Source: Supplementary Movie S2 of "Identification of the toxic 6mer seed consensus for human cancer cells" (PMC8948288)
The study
The authors transfect human and mouse cancer cell lines with small interfering RNAs (siRNAs) that share one backbone and differ in the 6mer seed, positions 2-7 of the guide strand, and ask how the seed sequence affects the cells.

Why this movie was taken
It is one of three matching movies of HeyA8 human ovarian cancer cells, each with a different siRNA at 10 nM: a non-targeting control (siNT1, Movie S1), siGGCAGU (this movie) and siGGGGGC (Movie S3). GGCAGU is the seed of the microRNA miR-34a-5p. There is a single panel in grey transmitted light, with no fluorescent marker; the paper describes its still images of these cells as phase contrast and uses an IncuCyte Zoom live-cell imager for growth. The field is 1.70 x 1.27 mm; scale bar 300 µm. The printed clock runs from day 2, 4:14 to day 6, 0:14; how its zero relates to transfection is not stated. About 24 distinct frames suggest one every 4 h or so (inferred).

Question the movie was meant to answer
How do the number, shape and appearance of the cells change, if at all, over several days with this siRNA?

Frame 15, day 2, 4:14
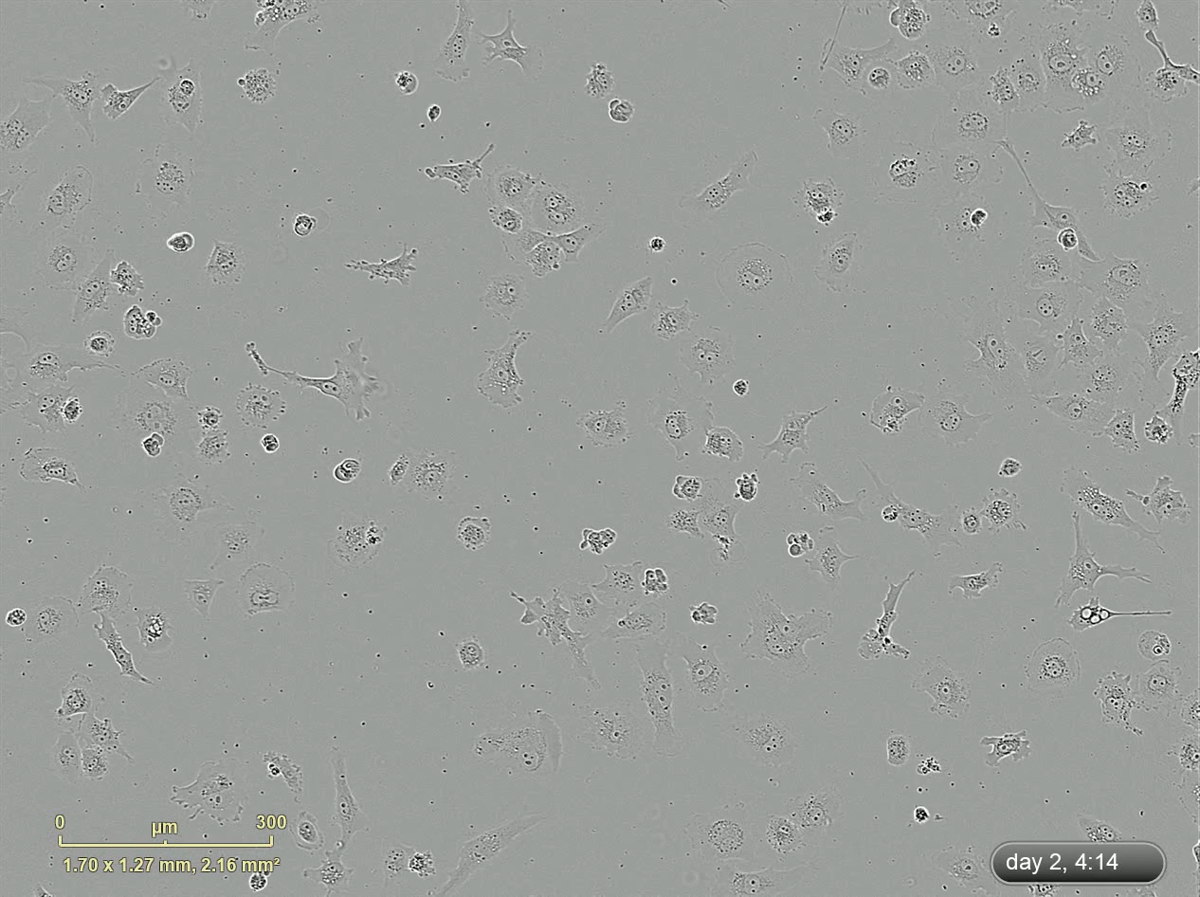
HeyA8 ovarian cancer cells normally spread on plastic, crawl and divide until they cover the dish. Here an siRNA probably works inside them like a microRNA: Argonaute holds the guide strand, and its seed, GGCAGU, pairs with matching sites, mostly in mRNA 3'UTRs, lowering many transcripts at once. In earlier HeyA8 work, an siRNA carrying only this seed lowered largely the same genes as miR-34a-5p, many of them needed for survival and cell division [PMC6206098]. The experiment asks whether the seed alone can change growth, form or survival.

By this frame the culture is sparse and mixed. It began at day 0 as about 70 round cells that attached, spread and roughly doubled by day 1; growth then slowed, so cells now cover just over a quarter of the field, against about nine-tenths with siNT1 at the same clock. Many cells remain attached, some broad and very thin, others drawn into spindles or long processes, and many have granules or vesicles crowded around the nucleus. Scattered among them are compact, refractile bodies. Single round ones could be mitotic or loosely attached cells, but the lobed, grape-like clusters look more like cells blebbing and breaking up, probably by apoptosis; no marker confirms this. Because siNT1 cells keep growing, transfection stress alone is unlikely to explain the difference, although this compares one field of each.

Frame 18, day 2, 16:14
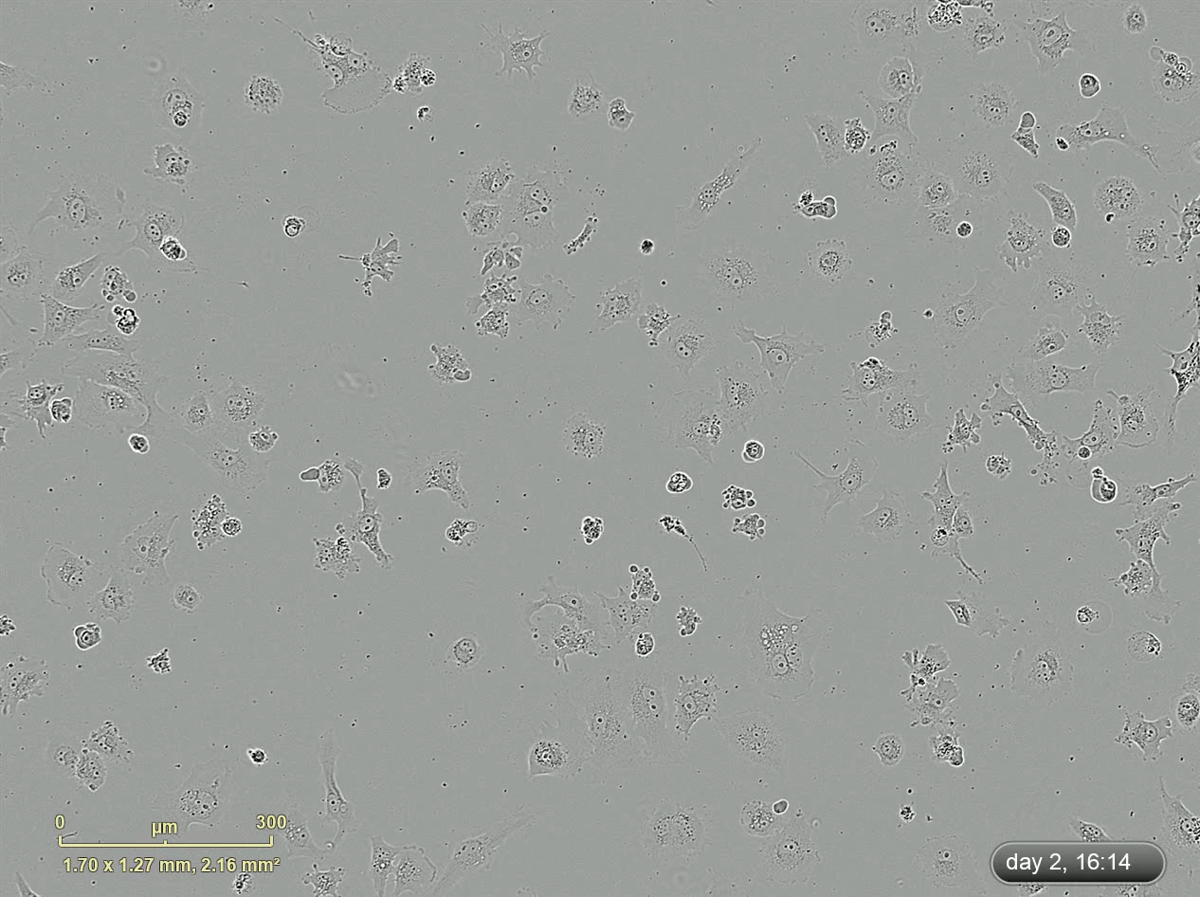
The culture is losing cells to shrinkage and breakup without visibly replacing them. Over 12 h the area held by flat, attached cells stays level or slips slightly, while the siNT1 cells at the same clock form an almost continuous spread layer. Among the neighbouring spread cells on the right, several give way to shrunken, ragged cells and lobed, blebbing clusters. Such shapes fit caspase-driven cutting of the actin cytoskeleton and adhesions, but other forms of death could look similar.

The response is uneven. Many cells still spread, and some change shape and position between 4-h time points, so they keep working actin and adhesions. One very broad cell low in the centre fills with large vesicles beside its nucleus, perhaps swollen endosomes or lysosomes, a sign of stress rather than proof of death. By 16:14 it shows two nucleus-like ovals within one outline, so it may be binucleate, through failed cytokinesis or fusion.

Several single round bodies persist in place for all 12 h. Mitosis usually takes about an hour, so these are more likely dead or arrested cells, which weakens my earlier mitotic reading for them. The siNT1 field makes delivery alone an unlikely cause of the loss.

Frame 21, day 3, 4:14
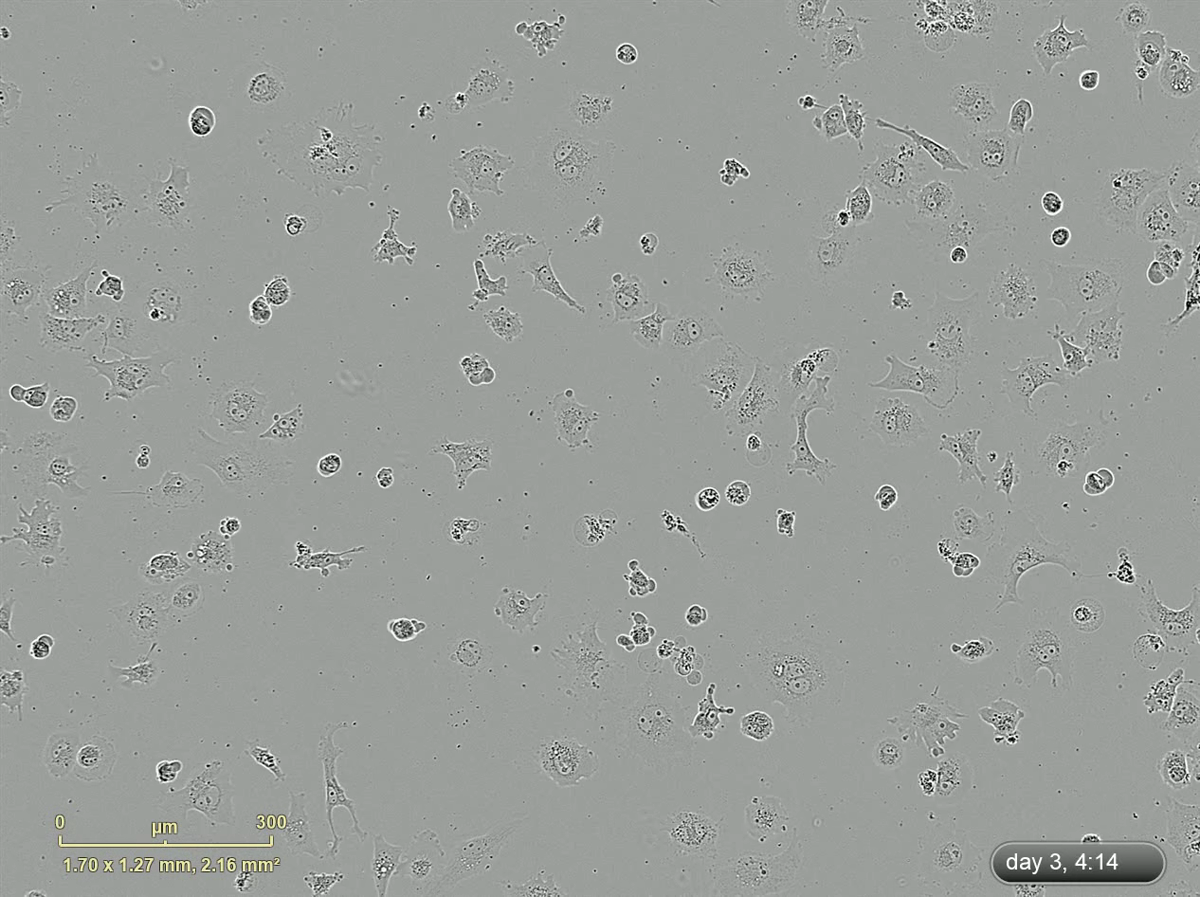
Cell loss begins to outweigh survival: dying cells condense into blebbed bodies that stay on the dish, and the area held by flat, attached cells falls by roughly a tenth in 12 h. Several small, lobed or stalked remnants barely move for 12 h, as dead material would.

Surviving cells remain able to remodel. A partly retracted cell at the upper left flattens into a very broad one that carries clumped material, perhaps debris from a dead neighbour; it has two nucleus-like ovals, as the vesicle-filled broad cell does. The ragged cells on the right likewise give way largely to spread ones, so I was too quick to read that shape as dying; it can be transient. The vesicle-filled cell also survives, its large vesicles now less prominent, which supports reversible stress, and its two ovals stay within one moving outline.

One low-central cell rounds up at 0:14, then appears flattened and single by 4:14, with no obvious daughter pair. It may have attempted division and failed, or only loosened and re-spread; without a DNA marker I cannot tell.

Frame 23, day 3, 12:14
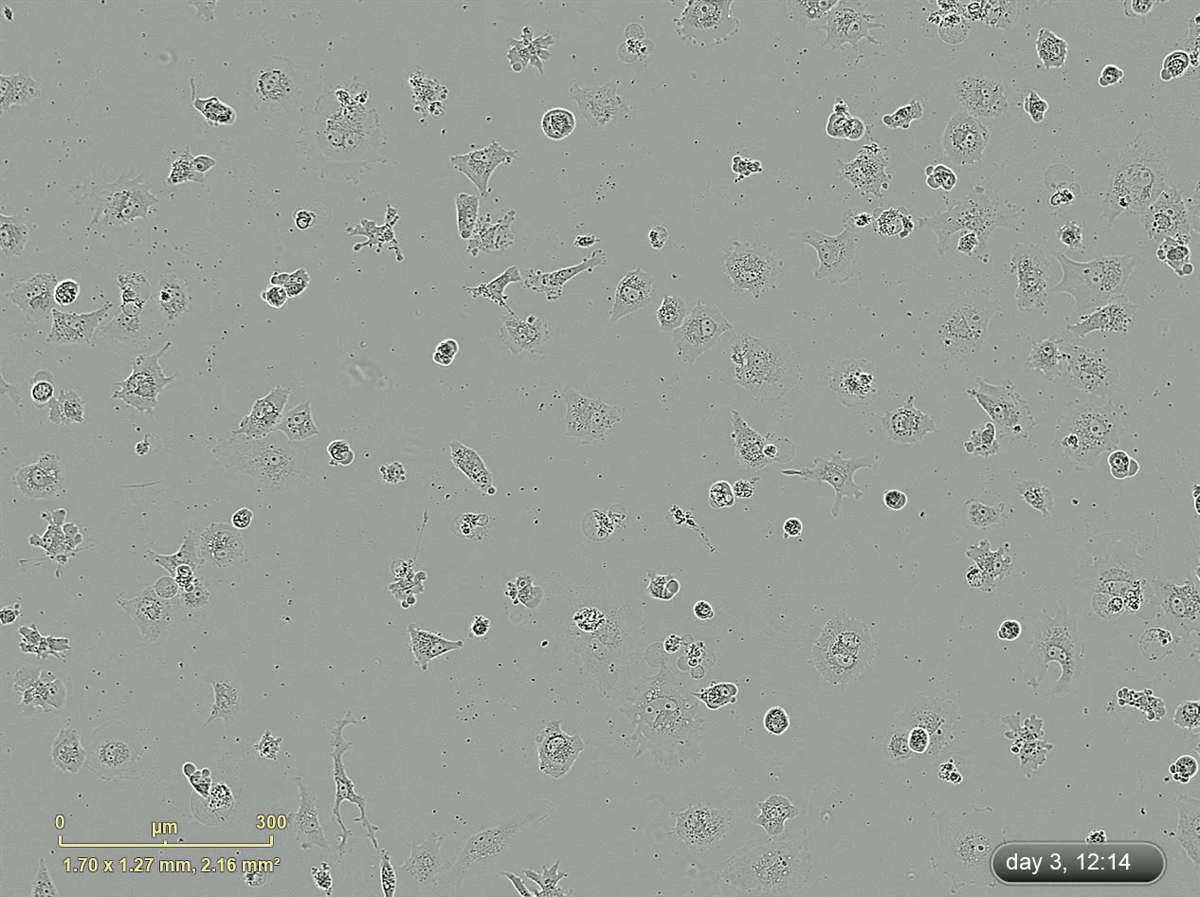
Individual cells die at different times, and together they remove attached cells quickly: the flat-cell area falls by roughly a quarter in 8 h while refractile bodies take up more of the field. On the upper right, two neighbouring round cells fail in turn. One shrinks beside a large pale bubble by 8:14, and the other crumples by 12:14. The bubble suggests a membrane that has lost control of water entry, perhaps secondary necrosis after apoptosis, though primary lytic death is possible. Near the left edge, a ragged attached cell turns into a lobed cluster, so retraction sometimes does lead to death.

Other cells remain active: a two-ended cell right of centre shifts and becomes star-shaped, which requires working actin and adhesions. The debris-carrying broad cell at upper left appears to round up at 8:14, with faint traces of its wide margin still around it, then lies flat and apparently undivided by 12:14. It shows two nucleus-like ovals afterwards as it did before, so this rounding did not create the binucleate state; temporary detachment fits, though a failed division or a different cell resting on it remains possible.

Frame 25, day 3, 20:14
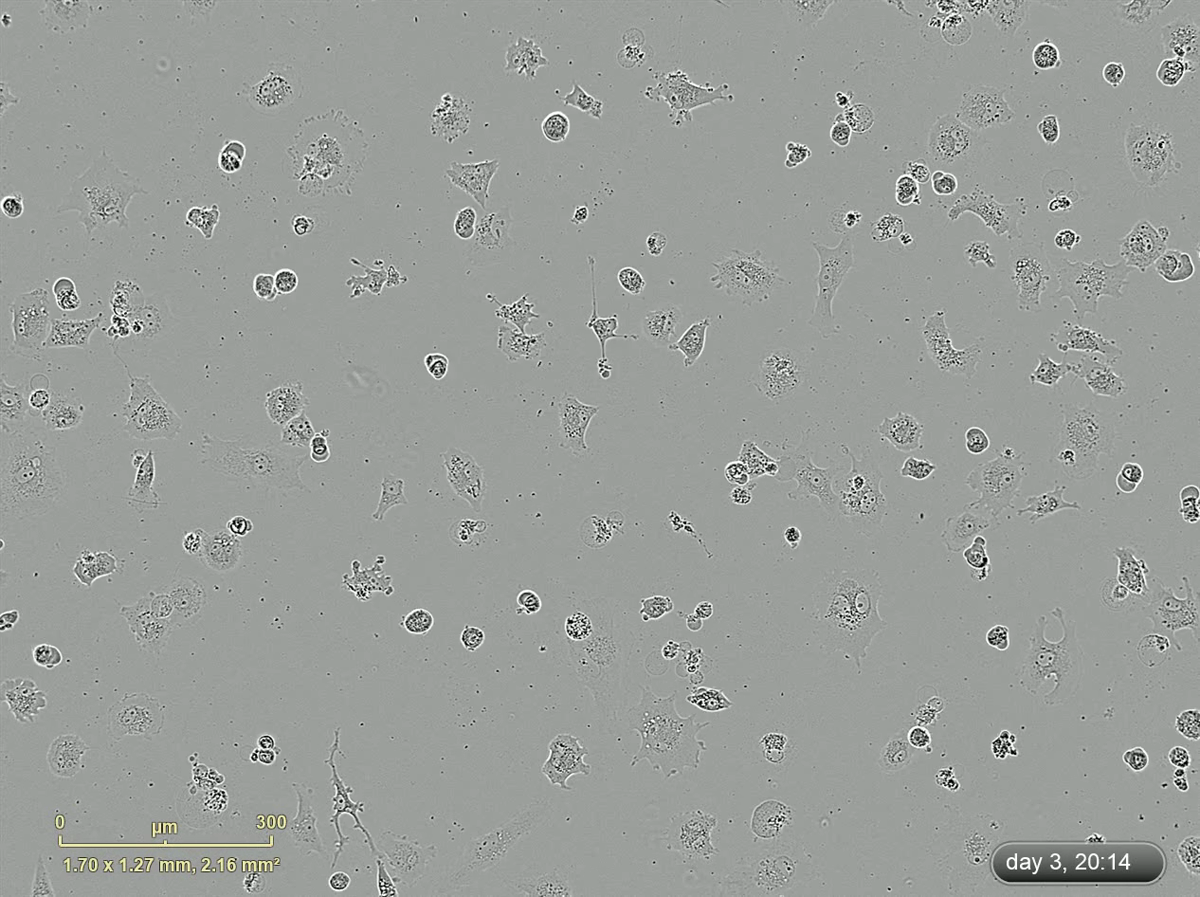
Cells keep dying one at a time while other survivors continue to crawl, and no pair is clearly dividing; the area held by flat cells is now about half what it was at day 2, 4:14. At lower right, a smooth round cell collapses beside pale lobes by 16:14 and shrinks further, the third round cell to fail this way. Rounded cells here therefore often seem to be heading for death rather than completing mitosis. Nearby, a ragged cell partly re-spreads at 16:14, then condenses into a small blebbed cluster by 20:14, so regaining adhesion does not mean lasting recovery.

The broad survivor right of centre with two nucleus-like ovals is the cell that earlier filled with vesicles; it has kept both ovals inside one outline since day 2, 16:14 while crawling and changing shape. Two overlapping cells would be unlikely to travel together for so long, so it is probably binucleate, through cytokinesis that failed before then or through fusion. Its notched neighbour reshapes its edges, which takes active actin. The debris-carrying broad cell at upper left now has a beaded, scalloped margin, probably retracting, though whether it will die is unclear.

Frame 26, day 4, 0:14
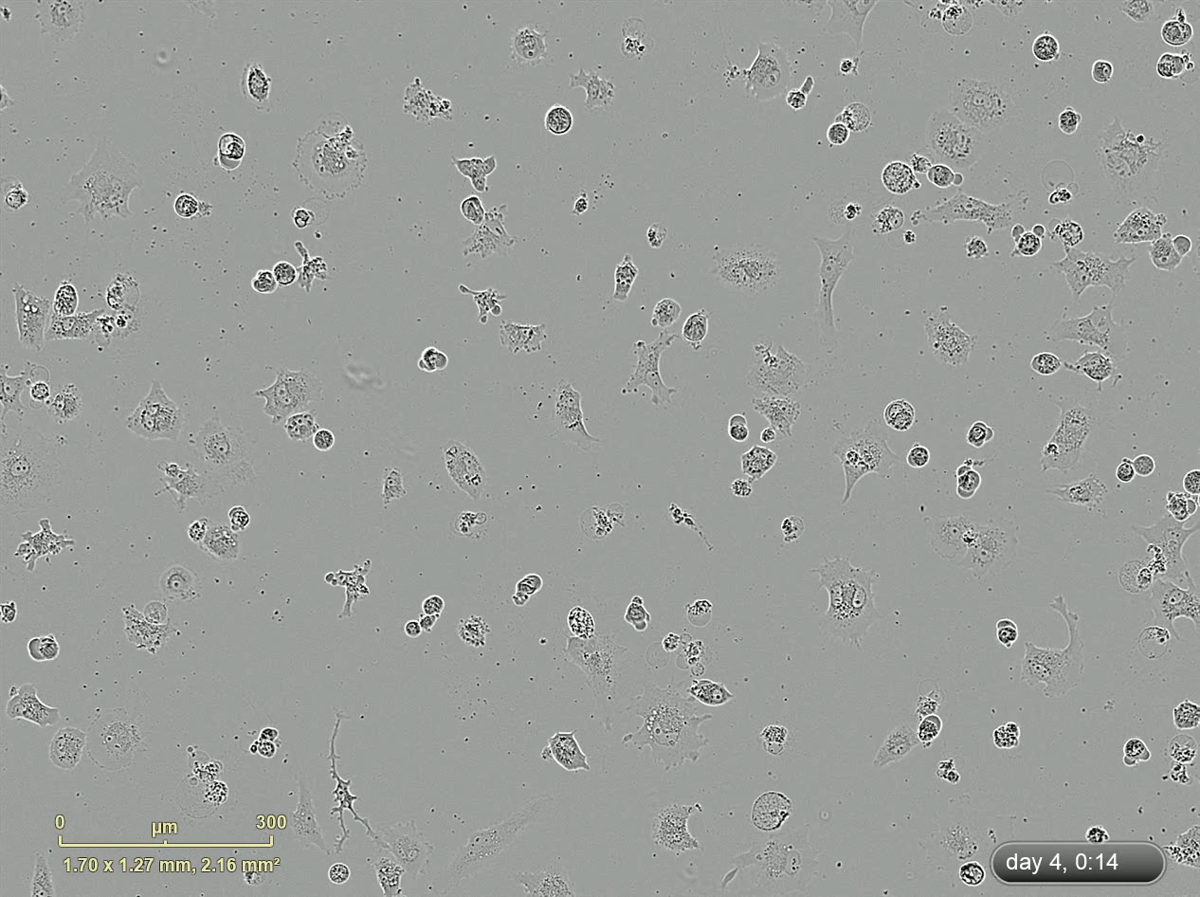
More attached cells now round up at about the same time, probably losing adhesion under stress, while neighbours still spread. Right of centre, a scalloped spread cell and its smaller, angular neighbour have both become round. Farther right, two of a trio of attached cells contract, one still holding on by short tethers, while the third flattens and smooths. Integrin release and actomyosin contraction would produce this. Mitosis could too, but I see no clear daughter pairs, and earlier rounded cells often died; later frames must decide.

Survivors still remodel: a crescent-shaped cell at right fills out, and an arched cell above it stretches. At upper left, the debris-carrying cell stays flat, its margin less beaded, so the retraction I suspected has not gone further.

At lower right, two separate flat cells, each with its own nucleus, now abut so closely that they almost share an outline. Contact can thus imitate two nuclei in one cell at a single time point, but the two-oval survivor has kept one outline through more than a day of movement, which contact would not explain well.

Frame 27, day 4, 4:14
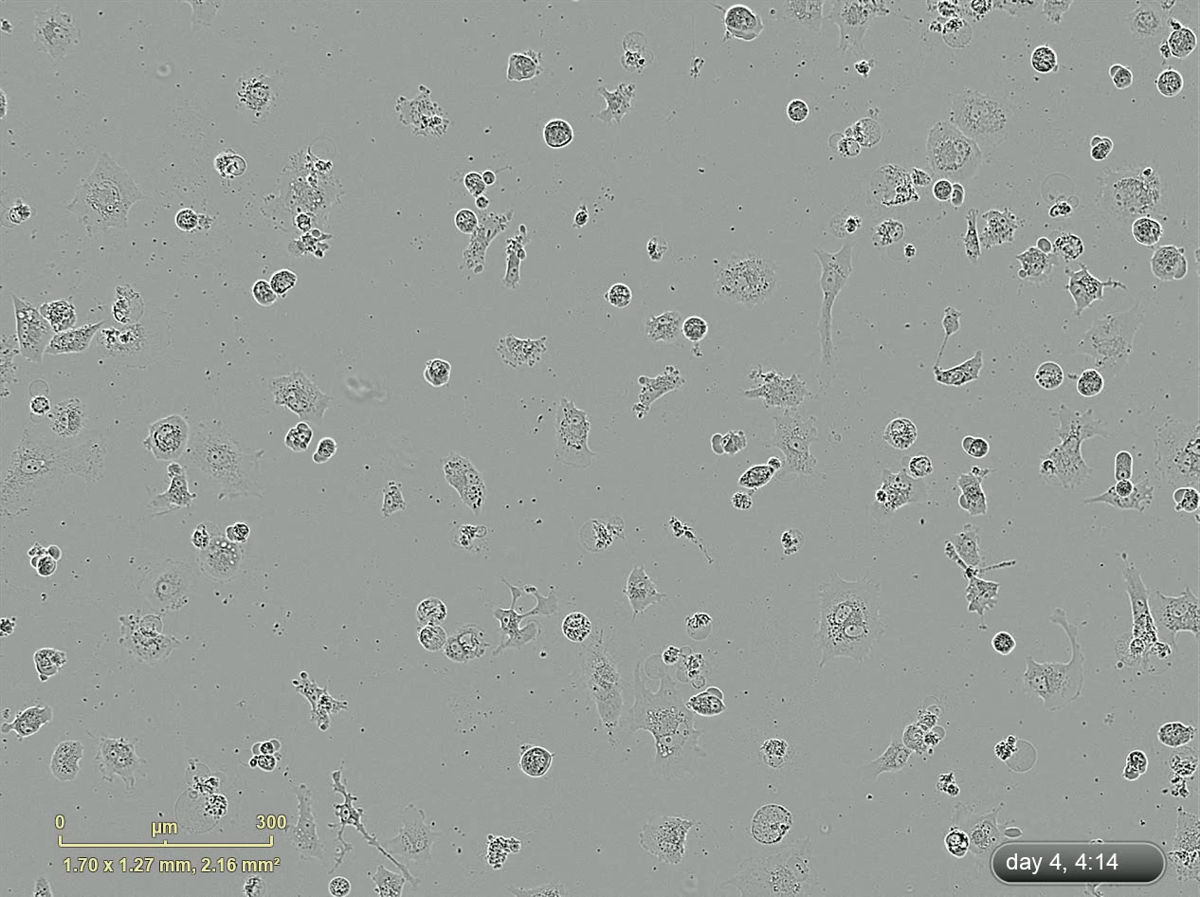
Cells that rounded up last time mostly stay round, which fits lost adhesion or a stalled state better than ordinary mitosis. Right of centre, one of the pair that rounded together has sunk into a low, ragged outline while the other stays round on a short tail, and neither has produced clear daughters. In the trio farther right, the tethered cell has now fully rounded while its flat neighbour stays spread.

Some cells fail: the large round cell at upper right loses its refractile rim and its contents clump to one side, probably after its membrane gave way, and a lobed cluster at lower right gains a pale bubble, as in earlier deaths.

Between them, one granular spread cell is replaced by two unequal bodies joined by a thin thread. This is the best division candidate so far, but a cell tearing apart as it crawls, or two cells touching, would look similar at 4-h intervals.

The debris-carrying cell at upper left has lost its smooth flat rim and turned ragged, so it is now retracting.

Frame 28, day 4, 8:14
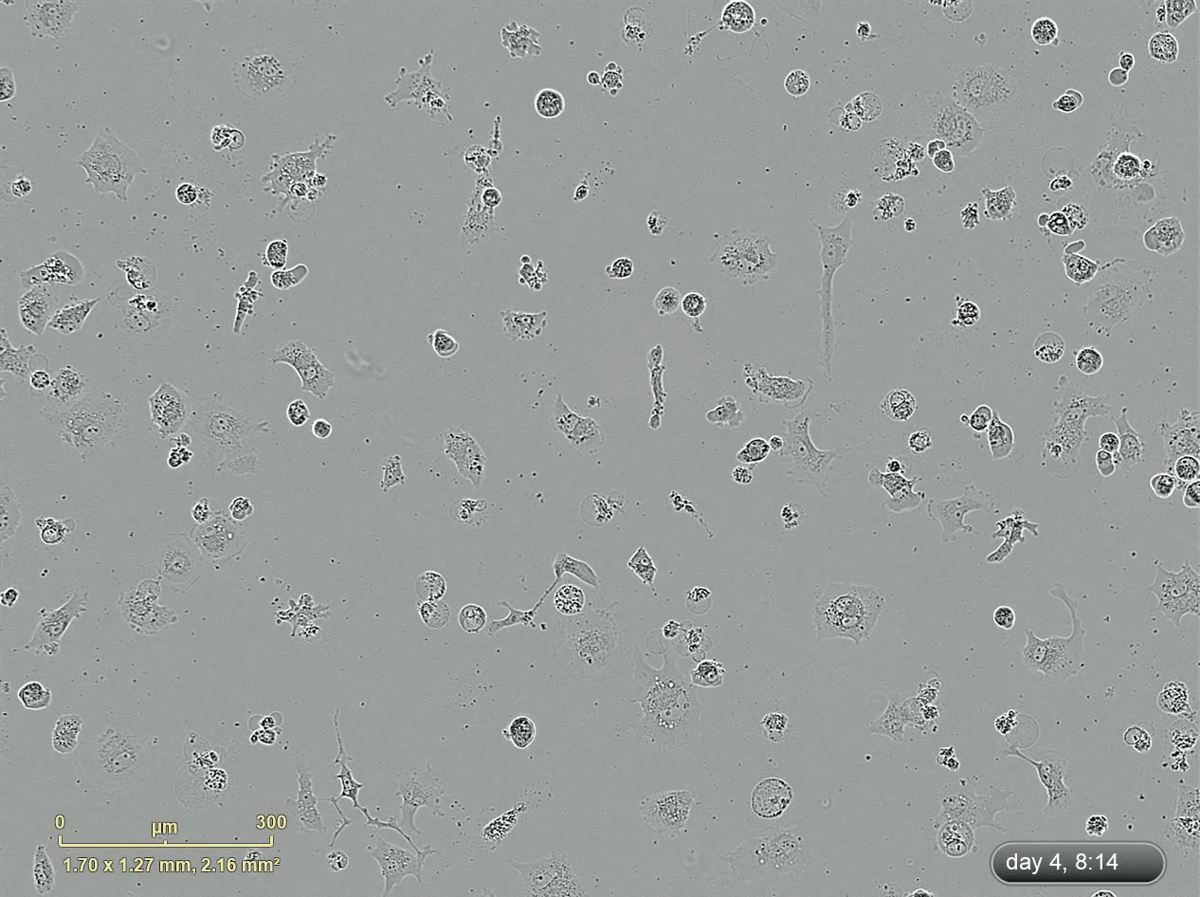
The last division candidate now looks wrong: the two bodies joined by a thread have given way to one condensed, blebbed body close to the same spot. They were more likely one cell stretched apart, which then contracted and probably began to die, although one part could have crawled off. A branched cell left of centre has now drawn into two bodies joined by a thin strand, which could equally be stretching or late cytokinesis.

Rounded cells keep failing at different times. In the trio at right, the round cell that never showed tethers now has a clear dome with its granules slumped to one side, as expected once the membrane loses control of water entry; its round partner stays intact. Above them, a star-shaped cell pulls in its arms and rounds up, still tethered.

Survivors still regulate adhesion: a granular cell right of centre smooths and extends, and the long beaded cell at lower left sharpens into slender processes. Attached cell numbers show no clear net gain.

